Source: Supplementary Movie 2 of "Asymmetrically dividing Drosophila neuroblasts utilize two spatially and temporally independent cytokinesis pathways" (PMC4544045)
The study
The authors film neuroblasts, the neural stem cells of the fly, in live brains dissected from third-instar larvae. They ask what the mitotic spindle and cortical polarity each contribute to placing and closing the cleavage furrow, focusing on Survivin, a component of the chromosomal passenger complex.

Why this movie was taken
It is part of the basic description of Survivin in unperturbed, wild-type neuroblasts. Green is Survivin::GFP; white/grey is His2A::mRFP1, which marks DNA. The caption describes a merged panel on the left and a Survivin-only panel in white on the right, but the two frames seen show only one merged panel. Spinning-disc confocal imaging, one frame every 20 s, 79 frames, about 26 min; the clock is h:mm:ss. The printed scale bar reads 4 µm, although the caption says 5 µm. Other labelled cells surround the filmed neuroblast; whether this is one plane or a projection is not stated.

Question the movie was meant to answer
Where is Survivin relative to the DNA over the course of a neuroblast division, and does its distribution change with time?

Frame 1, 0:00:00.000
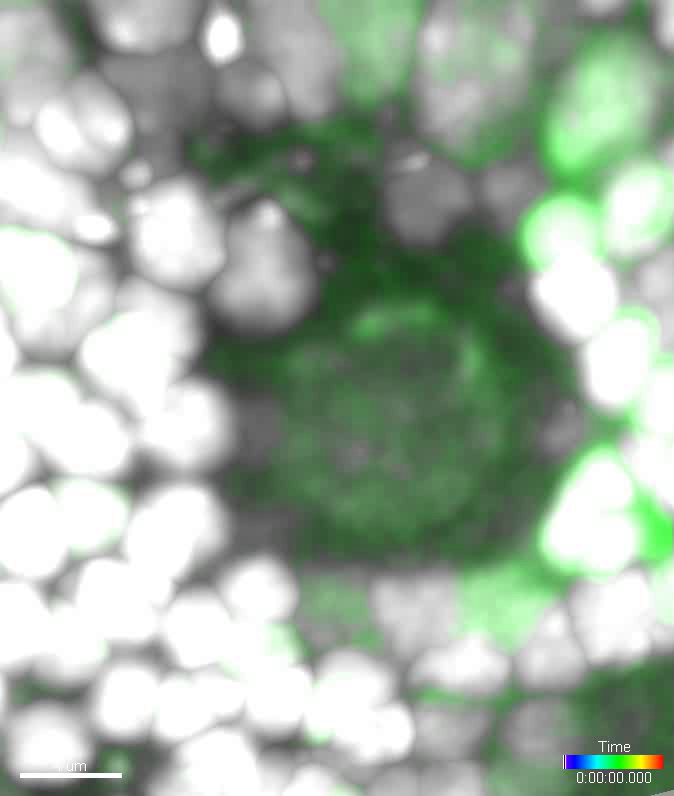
The large cell at the centre is a neuroblast, a stem cell of the larval fly brain. It divides unequally, renewing itself at the apical side and budding off a small ganglion mother cell basally, which will typically make two neurons or glia. Survivin is a targeting subunit of the chromosomal passenger complex, which carries Aurora B kinase. In other dividing cells the complex sits on chromosomes and centromeres until metaphase, where it corrects faulty kinetochore attachments, then moves at anaphase to the central spindle and equatorial cortex, where it promotes furrowing. The movie asks whether and when Survivin makes that transfer here.

The neuroblast has not yet entered overt mitosis; it is in interphase or perhaps early prophase. Its histone signal fills a broad, round nucleus with only weak clumps, so there are no compact chromosomes or metaphase plate. Survivin::GFP is mostly diffuse, at a similar level in nucleus and cytoplasm, so the nucleus does not yet hold a special store of it. It is modestly richer in arcs along one side of the nuclear edge. The histone signal also appears raised there, so the arcs are probably chromatin lying against the envelope. There is no centromere-like set of spots and no midzone band.

The smaller surrounding cells, probably progeny and neurons, have dense, bright nuclei. A few carry strong Survivin signal, perhaps younger progeny that retain or still make it.

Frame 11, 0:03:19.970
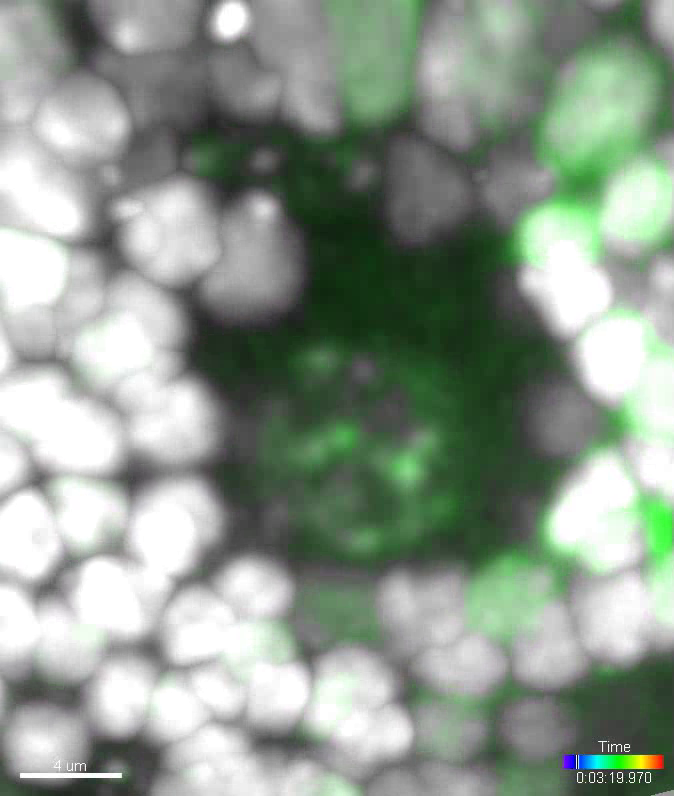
The neuroblast is going through prophase: its chromosomes are condensing, and Survivin is concentrating on parts of them. For the first minute, Survivin stays mostly diffuse, with arcs at the nuclear edge. By about 2:20 it has drawn into elongated strands, and by 3:20 into fewer, brighter patches deeper inside. The faint histone signal breaks up over the same period, from an even haze into separate clumps and strands, which supports condensation.

Survivin in the open cytoplasm falls by about a quarter by 3:20, while the level in a neighbouring Survivin-positive cell hardly changes. The chromosomes are therefore probably recruiting a soluble cytoplasmic pool, although new protein cannot be excluded.

One arc can be followed as it becomes a strand and moves inward, as expected of chromatin leaving the nuclear edge. In other cells, histone phosphorylation by Haspin and Bub1 recruits the complex to inner centromeres, so these patches may be pericentromeric heterochromatin, which the histone signal cannot show by itself. The patches still lie within a rounded zone, with no metaphase plate, so nuclear envelope breakdown cannot be judged.

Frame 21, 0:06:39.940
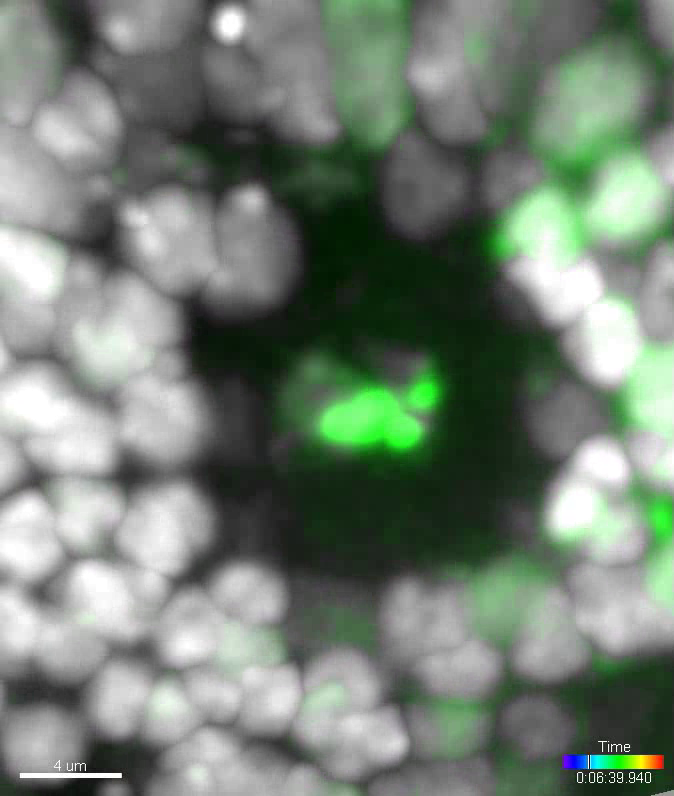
The neuroblast has moved into prometaphase, and its spindle is probably gathering the chromosomes toward the equator. By about 4:20, Survivin has condensed from patches into a few compact foci still scattered across the old nuclear area. Between 4:20 and 5:00 they draw together abruptly and the rounded zone is lost, so the nuclear envelope probably opened to spindle microtubules then, though no envelope or tubulin marker shows this.

By 5:40 most foci have joined into one elongated mass, leaving two outliers that close in by 6:40 as the mass turns. The plate therefore looks nearly assembled but not settled. Faint histone signal extends beyond the foci, as chromosome arms would, which strengthens the centromeric reading. Having so few foci fits flies' four chromosome pairs.

Survivin brightens sharply on the foci as the surrounding haze dims, supporting recruitment from a soluble pool. There, Aurora B would be placed to correct faulty attachments. No midzone or cortical band is visible.

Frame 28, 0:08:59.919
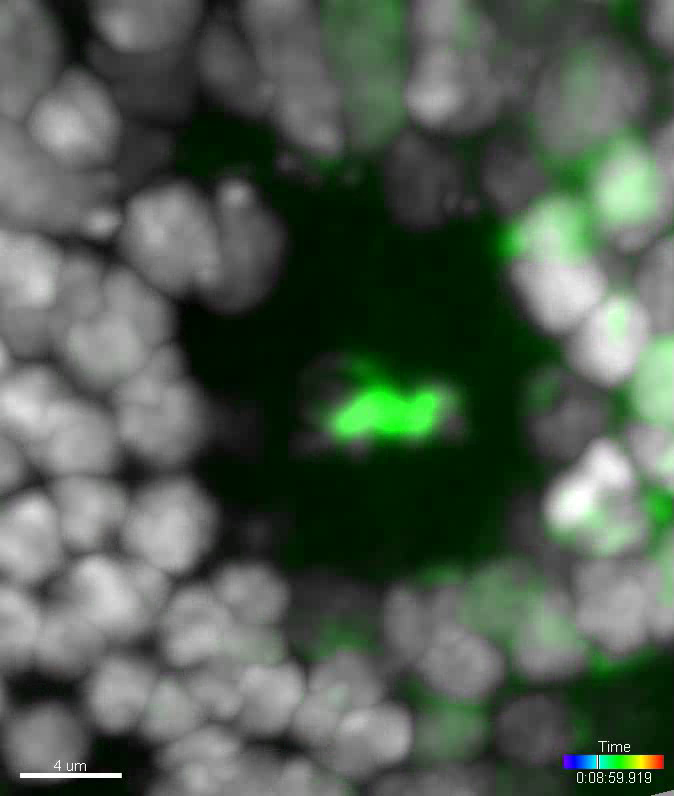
The neuroblast has finished gathering its chromosomes into a metaphase plate, and Survivin stays on them. The last outlying focus joins the main mass by 7:00, and by 8:00 the foci form one compact bar that keeps roughly the same orientation to 9:00, probably because opposing kinetochore pulls now balance. The spindle is unlabelled, but it should run perpendicular to this bar.

Faint histone signal protrudes from the ends and one side while Survivin fills the core, as expected if centromeres line up at the equator and arms trail outward. The Survivin haze beside the plate fades by 8:00, perhaps through recruitment or late alignment, though bleaching may contribute. A thin Survivin extension at 8:40–9:00 lies near histone signal, so it is more likely chromosomal than early transfer to the spindle.

No sister separation, midzone band or cortical Survivin is visible. The cell is probably waiting for the spindle checkpoint to be satisfied, with Aurora B placed to correct remaining faulty attachments.

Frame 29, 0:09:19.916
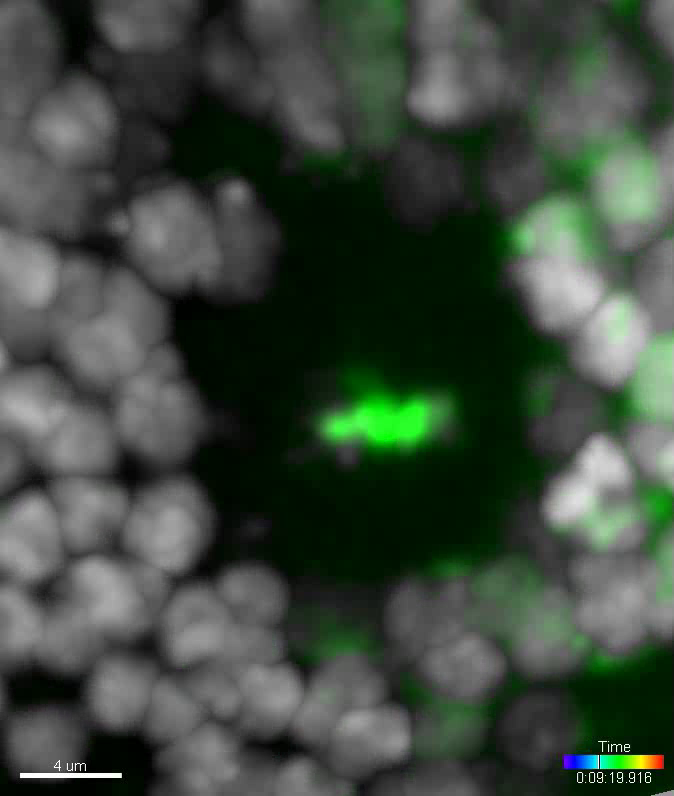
The neuroblast is still in metaphase, and its chromosome plate does not clearly change over these 20 s, as expected while it waits for the spindle checkpoint. The Survivin bar looks slightly smaller, about 4.4 by 1.8 µm instead of 4.6 by 2.0 µm, and one end now shows as a narrower lobe. However, histone signal dims by about a quarter in unrelated cells across the field, and the plate's Survivin signal and the nearby histone dim too. The shrinkage is therefore most likely an edge effect of the dimming, and the lobe a detail no longer hidden by saturation. Neither is good evidence that a chromosome has shifted or that Survivin has left the plate.

The bar keeps its orientation and does not split across its width, as sister separation would require, so this is not anaphase. Survivin stays concentrated on the chromosomes, with no visible band at the midzone or cortex. The thin extension persists and dims only a little more than the rest of the field, so its chromosomal origin stays plausible but unproven. It gives no clear sign that transfer to the spindle has begun.

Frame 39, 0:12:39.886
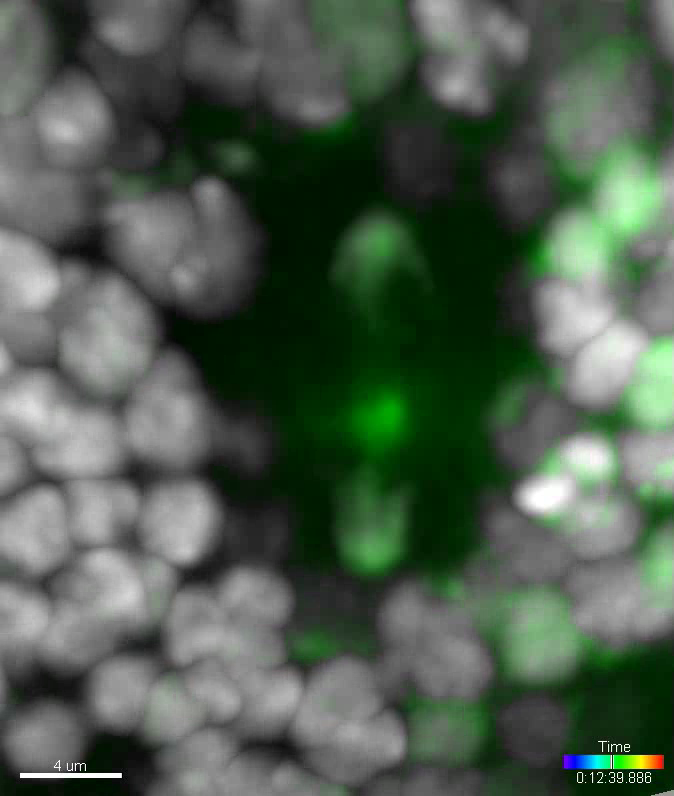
The neuroblast has satisfied its checkpoint and gone through anaphase, and Survivin is moving from the chromosomes to the midzone. The plate holds until 10:20 and has opened by 11:00. Sister sets then part fast, spanning roughly 5 µm at 11:00, 11 µm by 11:40 and 14 µm by 12:40. Their arms trail in V shapes, as expected when spindle microtubules pull centromeres poleward.

Survivin stays brightest on those leading, presumably centromeric, ends through 12:00. From 11:20 a weak haze between the sets is nearly twice as strong as in the cytoplasm beside it, so some transfer may begin early. Patches gather at the midzone by 12:20 and a compact focus by 12:40. Over the last minute Survivin on the leading ends falls by about half while their histone signal does not, so Survivin is leaving the chromatin rather than bleaching or going out of focus. In human cells, removal of Cdk1 phosphorylation lets the kinesin MKLP2 carry the complex to the spindle (PMC7337490); the same logic probably applies here, though recruitment from the cytoplasm may contribute. Fainter signal extends sideways from the focus, but no distinct cortical band is resolved.

The focus lies closer to one chromosome set, probably the future ganglion mother cell's, fitting an off-centre division site. No furrow is clear yet.

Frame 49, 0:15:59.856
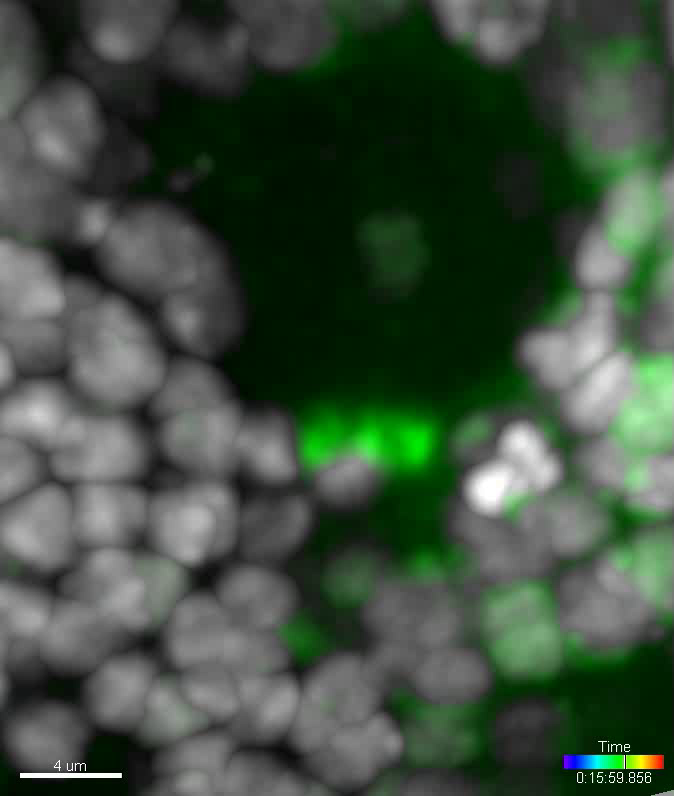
The neuroblast is in cytokinesis, and Survivin forms a band across the division site as separate central and flanking pools come together. At 13:20–14:20 the midzone focus persists. One flanking patch strengthens first, about 1.5 µm basal to the focus, and by 15:00 patches sit on both sides. The focus itself moves about 0.8 µm basally, so that by 16:00 all lie in line in one intense band, still three-peaked, that has narrowed from about 6 to 5 µm. In the companion recording with myosin labelled, the flanking Survivin lies on the myosin-rich furrow cortex, so these patches are probably that cortical pool, drawn toward the central spindle as the actomyosin ring closes. Aurora B there could promote ring constriction and midzone bundling.

Neighbouring nuclei appear beside the band from about 13:00, as if filling space the furrow opens. The band stays nearer the basal chromosomes, leaving a large apical cell and a small presumptive ganglion mother cell, which supports the earlier polarity reading.

Both chromosome sets lose their trailing arms and become compact by about 14:20. The apical set then fades in both markers, its histone faster than in neighbouring nuclei, consistent with decondensation or drift out of focus. The basal set loses Survivin until about 13:20 but keeps a weak remainder. Closure is not complete.

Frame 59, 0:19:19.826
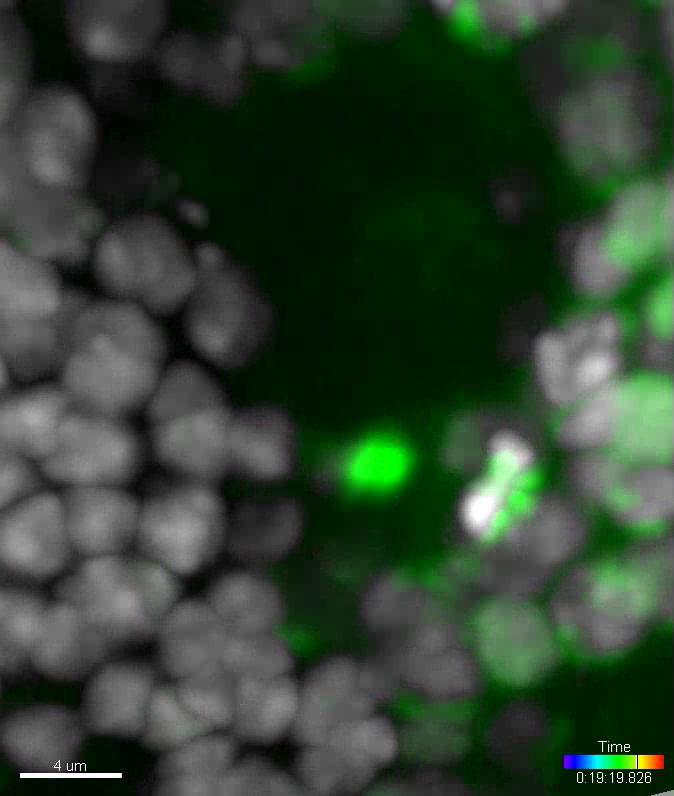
The neuroblast's furrow is closing, and Survivin is being gathered with it into one compact, midbody-like focus. The band shortens steadily from about 5 to 2.5 µm across the division site, roughly 0.8 µm/min, while its patches fuse and both edges move inward. This is probably the actomyosin ring pressing antiparallel microtubule bundles together, with Survivin kept on the midzone or furrow cortex. Compaction could explain much of the brightening. Without a membrane marker, full closure and abscission cannot be judged.

The apical chromatin's histone signal disappears by 17:40, leaving a faint Survivin haze that broadens. The basal set flattens, spreads and fades more slowly. Both fit decondensation in reforming nuclei, though loss of focus may contribute, especially apically.

Beside the furrow, a smaller cell with bright, condensed chromatin gains Survivin along one side from 16:40, and distinct patches appear by 17:40. It is probably a ganglion mother cell in early mitosis, loading its own passenger complex onto chromosomes; a dying cell is less likely. A second cell, against the neuroblast's apical side, also gains Survivin on condensed chromatin from about 17:40.

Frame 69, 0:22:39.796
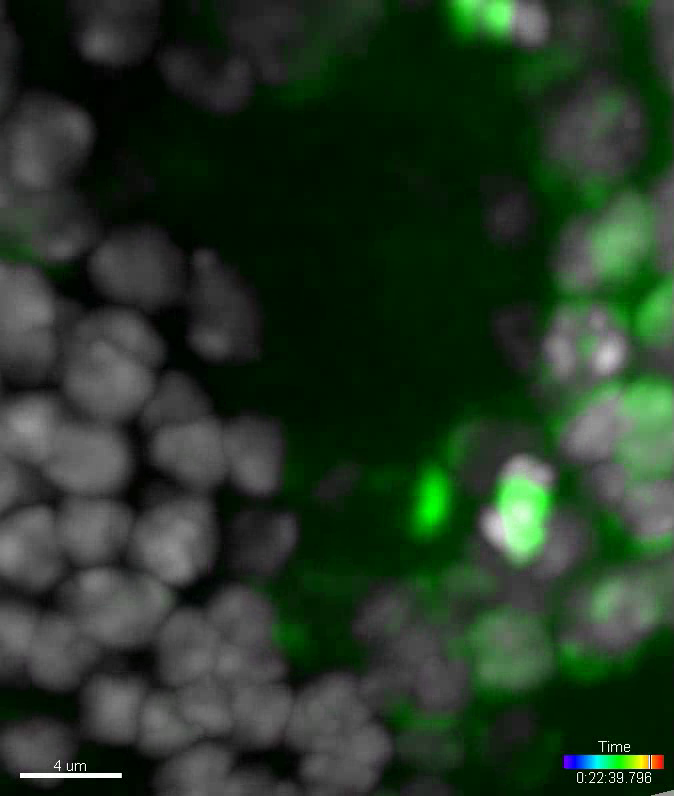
The neuroblast's furrow has probably constricted to a narrow bridge, and Survivin remains on the midbody-like remnant. The focus narrows across the division site from about 2.5 to 1.4 µm by 21:40, then barely changes, while its length along the apical-basal axis stays near 2.3 µm, so it becomes longer than wide. That shape fits microtubules bundled inside a bridge. It also shifts about 2.5 µm, partly basally and partly toward the neighbouring mitotic cell. That cell's chromatin moves roughly half as far in the same direction, while nuclei on the other side hardly move, so the bridge may be carried along by local tissue movement, or closure may be off-centre. By 22:40 it has dimmed slightly, perhaps from Survivin loss, bleaching or leaving focus. Abscission cannot be judged. The apical chromatin is no longer visible, and only a faint, broad Survivin haze remains there.

The neighbour, probably a ganglion mother cell, concentrates Survivin from patches on one side into a bright chromatin core, with histone protruding at the edges. This repeats the neuroblast's plate pattern, which strengthens the mitotic reading and weakens cell death. Its chromosomes have not separated. The cell at the neuroblast's apical side continues to build up Survivin on its condensed chromatin.

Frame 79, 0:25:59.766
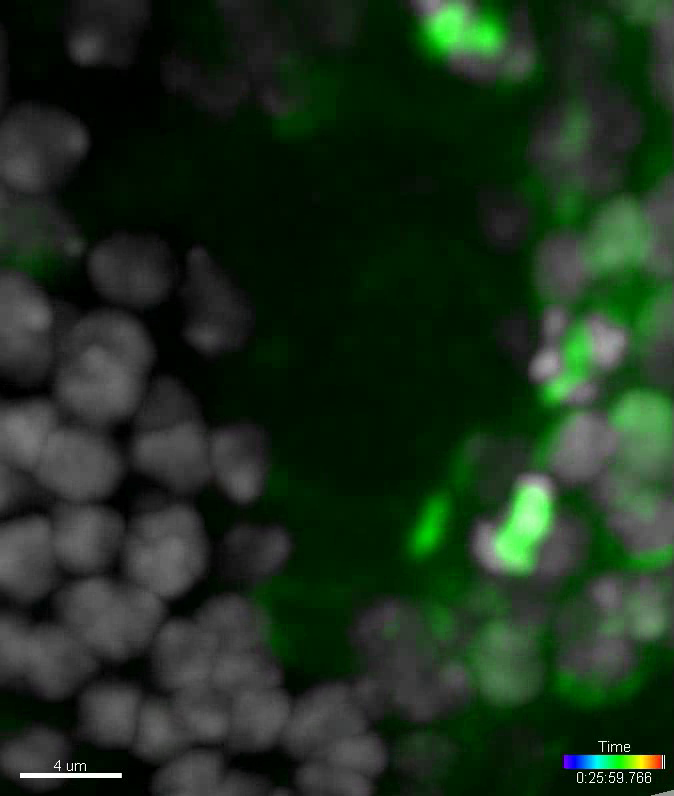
The neuroblast keeps its Survivin in the narrow bridge it presumably still shares with its small daughter, and this remnant is slowly losing signal. It stays about 2.4 µm long and thins only from about 1.2 to 1.1 µm, near the resolution limit. It tilts from about 10 to 25 degrees off the division axis and moves about 1 µm basally. Its peak Survivin falls by about a quarter while Survivin in the adjacent metaphase cell does not, so loss from the bridge or defocus is more likely than bleaching. In the companion recording with myosin labelled, the remnant also thins and tilts, so this reshaping is not peculiar to this cell. Abscission remains unproven. No concentrated Survivin pool reappears where the apical chromatin faded, so the last detectable concentrated pool is at the division site.

The adjacent presumptive ganglion mother cell stays in metaphase. Its Survivin bar narrows and becomes two-lobed along the plate, but chromosome sets do not part across it, suggesting continued alignment or checkpoint delay.

A second small cell farther along the neuroblast's border is probably in prometaphase. Survivin concentrates amid a rosette of condensed chromosomes by 23:40, then extends into a strand toward a second patch. This suggests centromeres clustered inward with arms outward, repeating Survivin's early chromosomal localization. The mitotic cell at the apical side carries a bright, two-lobed Survivin mass on its chromatin.

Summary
A neuroblast divides unequally, renewing itself apically and budding off a small, probable ganglion mother cell basally. Survivin's passenger complex, which carries Aurora B, is known from other cells to correct chromosome attachments and then support cytokinesis. Here Survivin begins diffuse at similar levels in nucleus and cytoplasm (0:00), gathers into strands and patches during prophase (2:20–3:20) as the cytoplasmic level falls, then into bright, probably centromeric foci that assemble into a metaphase plate by about 8:00. The plate opens between 10:20 and 11:00. Survivin stays brightest on the leading chromosome ends until about 12:00, forms a midzone focus by 12:40 and, joined by flanking patches, a band across the division site by 16:00 while declining on chromatin. Probable ring constriction narrows this band from about 5 to 2.5 µm by 19:20 and to a midbody-like remnant about 1.4 µm wide by 21:40. The remnant persists, dimmer and tilted, to 26:00. Abscission cannot be judged. Neighbouring small cells load Survivin onto condensed chromosomes in their own mitoses.

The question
The movie answers this clearly for one cell. Survivin's distribution changes with cell-cycle stage: diffuse at 0:00, concentrated on chromosomes at 6:40 and through metaphase, shared between separated chromosomes and midzone at 12:40, then mainly at the division site at 16:00–26:00. A weak haze lies between the sister sets within about half a minute of separation, and concentrated midzone Survivin follows one to two minutes after it. Between 11:40 and 12:40 Survivin on the leading ends about halves while their histone signal does not fall, so this is real departure from chromatin.

Some details are only partly answered. Centromeric placement is inferred from foci with histone-labelled arms outside them. This movie has no membrane or tubulin marker, so cortical and central-spindle pools are separated only by comparison with the companion myosin recording, and later loss from chromatin may include bleaching or defocus. Lengths use the printed 4 µm bar; if the caption's 5 µm is right, they are a quarter larger. The frames do not show whether Survivin is required for furrowing.

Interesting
1. The midzone focus forms off-centre at 12:40, about 7 µm from the apical chromosomes but 5 µm from the basal ones. Spindle asymmetry may already set daughter size before clear furrowing; it is known to help place the neuroblast furrow (PMC5680339). In the one companion cell with myosin labelled, however, midzone Survivin first forms about midway between the sets, so the offset may not be general or may reflect tilt. Confidence is low. Imaging tubulin, membrane and Survivin in three dimensions, including in polarity mutants, would test this.

2. Midzone Survivin appears centrally first. Flanking patches follow, one of them about 1.5 µm more basal, and the focus moves basally as all three join by 16:00. In the companion recording, similar patches lie on the myosin-rich furrow cortex, so two pools, central-spindle and cortical, probably form at different levels and are brought together by closure. Confidence is high for the sequence and moderate for the identities. Photoconverting chromosomal Survivin, with myosin and tubulin labelled, would trace each source.

3. The remnant shifts about 2.5 µm basally and toward a neighbouring mitotic cell after 19:20 and later tilts. That cell's chromatin moves the same way, so local tissue movement may carry both, though pulling, crowding or off-centre closure could contribute. The companion cell's remnant also tilts but hardly moves sideways, so tilting alone needs no special neighbour. Confidence is low. Tracking many divisions with a membrane label, with and without mitotic neighbours, and laser-cutting their contacts would test it.

